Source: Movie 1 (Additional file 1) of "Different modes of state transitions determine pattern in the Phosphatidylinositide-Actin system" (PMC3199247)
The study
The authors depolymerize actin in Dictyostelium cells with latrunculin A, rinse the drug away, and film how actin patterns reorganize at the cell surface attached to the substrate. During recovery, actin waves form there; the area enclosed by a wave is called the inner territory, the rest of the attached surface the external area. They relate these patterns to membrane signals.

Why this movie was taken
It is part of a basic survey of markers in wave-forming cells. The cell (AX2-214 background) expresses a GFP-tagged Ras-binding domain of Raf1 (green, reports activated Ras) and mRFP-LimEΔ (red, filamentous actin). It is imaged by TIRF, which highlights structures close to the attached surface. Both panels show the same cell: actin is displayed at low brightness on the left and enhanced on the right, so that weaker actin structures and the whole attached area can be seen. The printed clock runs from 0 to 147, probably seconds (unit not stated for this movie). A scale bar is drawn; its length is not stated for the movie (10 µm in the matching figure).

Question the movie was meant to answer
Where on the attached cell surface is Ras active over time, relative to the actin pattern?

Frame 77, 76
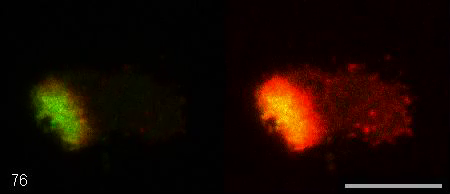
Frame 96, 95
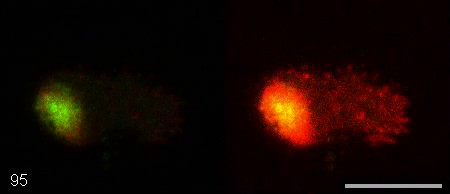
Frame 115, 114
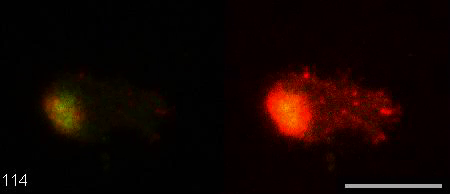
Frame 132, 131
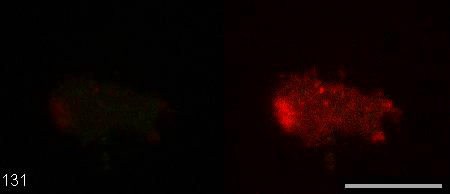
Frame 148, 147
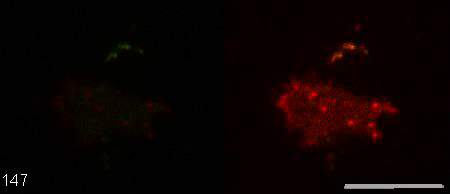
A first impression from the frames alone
Actin condenses while Ras-GTP falls, and a dense actin oval outlives Ras by several clock units. Seen: the Ras-binding signal drops stepwise from about clock 97 and is essentially gone by 125. LimEΔ in the same compacting patch rises to a peak near 116–120 and only then falls. The opposite changes argue against simple loss of membrane contact, and the diffuse Ras probe elsewhere fades much less, which argues against bleaching. Inference: losing Ras-GTP does not end the actin state at once. The network may be gathered by contraction, or kept up for a while by inputs downstream of or parallel to Ras, so Ras and actin would have different off-times. An actin-dependent negative feedback on Ras (dense actin recruiting a GAP) would also give this order.

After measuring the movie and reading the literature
Actin patch briefly outlives its Ras signal
In one amoeba, as a Ras-active, actin-rich patch on its underside shrank away, the Ras signal went out about ten time units before the actin did, which looks mostly like the end of an actin fringe that already lay just outside the Ras zone while the patch was shrinking.

This is one collapse in one cell; no other movie carries a Ras label, and the tests that would settle the cause (more collapses, swapped colours, a membrane marker) cannot be run. One stand-in test, Movie 4 with PTEN, came out against a lag.

Within that limit, the first reader's observation holds. As the Ras-active territory shrinks, the Ras probe weakens from about frame 97 and is gone by 125-127. Actin in the patch brightens between frames 109 and 121, then fades by 135. The panel used is not clipped, external green is nearly steady and no frames repeat. Actin in the final patch goes off 9-13 units after Ras, whichever threshold is used.

The brightening is smaller than it looks. It starts from a dip: at the final site the peak is only about 4% above frame 90, and the brightest pixels are some 15-20% above earlier highs. Total actin merely pauses in its long decline. This is compaction more than new assembly, though with fast turnover the filaments need not be the same ones (inference).

Nor does the ending need a special mechanism. A narrow fringe of actin lies outside the Ras zone from the start of the movie, and kymographs show the fringes running together into the final oval. The earlier lag has the same sign, but its size depends heavily on threshold. The local actin rise at the end is close to earlier values. The paper's own line scan of this cell shows the fringe (Fig 3B). Of three other movies measured, one agrees: in Movie 3 actin peaks as PIP2 recovers and halves 8-15 s later. Movie 4 disagrees and Movie 10 is too coarse.

What remains unusual is that Ras disappears over the last few micrometres within about four frames. A patch below a viable size is one reading; it is untested. Shut-off of Ras by dense actin is not favoured, since Ras starts to fall before the final brightening, but because actin was equally dense at frame 90 a slow feedback is not excluded. Contraction, probe kinetics and local membrane change also remain open.

The nearest paper opened, Miao and colleagues, has Ras as one band enclosed by actin peaks in travelling waves. New here is only the order and interval at one extinction, which the source paper does not describe. Two older wave papers could not be checked. Real, modest, a new case of a known kind.

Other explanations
1) Contraction gathers a fixed network. For: integrated actin nearly flat while area shrinks; footprint shrinks from 13,200 to about 5,700 px. Against: myosin-II and cortexillin lie outside the territory in other cells of the paper; wave actin turns over in <10 s (PMC2851664). Not tested here; may coexist. About 0.2.
2) Dense actin shuts Ras off through negative feedback (GAP). For: slow negative feedback is published (PMC6413885). Against: Ras falls from about frame 97, before the rise from about 109. Limit of that argument: actin at the site was already as dense at frame 90 (96.7), so a slow feedback is not excluded. About 0.1.
3) Membrane leaving the TIRF field, or a cup or pocket closing. For: green at the site after frame 128 is about 3-5, below the external 6. Against: actin rises while Ras falls, and site actin settles at the external level. The apparent lift-off control holds only in frames 5-30 on the outer side (lag 5.5, IQR 0-9); later outer-side lags are 17-23 by own half-plateau, although they look shorter at fixed thresholds. No membrane marker. About 0.15.
4) Bleaching, clipping, codec or display effects: unlikely to give a lag of many frames; weak green under bright red may be slightly distorted. Under 0.05.
5) Probe kinetics (LimE, RBD exchange): cannot be excluded.
(Rivals overlap; the figures need not sum to one.)

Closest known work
Nearest: PMC6413885 (Miao 2019; opened). Same: in Dictyostelium waves Ras/PIP3 form one broad band and LimE two peaks enclosing its edge, including a trailing band; signalling and cytoskeletal networks have different time scales, with slow negative feedback. Differs: travelling bands, not a shrinking patch going out. Left as new: only the off-order and interval of Ras and actin at one such extinction.
PMC2851664 (opened): actin waves border the PIP3 area, which expands and shrinks; <10 s turnover; no Ras off-time in passages read.
PMC5154761 (opened): Ras/PIP3 patches ringed by SCAR, also in basal waves; cup closure by inward collapse of the rim; no Ras/actin off-time in passages read.
PMC7614961 and PMC12380181 (opened): no matching time course in passages read.
PMC7416115, PMC10806400 (RasGAPs): seen in search only. Gerhardt 2014 and Bretschneider 2009: not returned by title searches, not checked; either could contain the retraction timing.

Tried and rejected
Tested and set aside: clipping, repeated frames, bleaching, lift-off as sole cause. 
Results against my reading: Movie 4 shows no lag; Movie 10 is too coarse to count; the earlier lag ranges from 3 to 25 units with fixed thresholds; the actin peak barely exceeds the frame-90 level at the site; per-pixel actin rise at the end is not clearly larger than before. My first draft said the final density rise exceeded the earlier edge and gave it as +40%; that is withdrawn, because it was measured from a dip.
Discarded: Movie 4 area/brightness correlation 0.69, driven by two dropouts to zero. Movie 3 has clipped pixels (6% actin, 13% PIP2), so only its timing is used; label bleed-through is not excluded. A check failed on a formatting error and was rerun as a check.

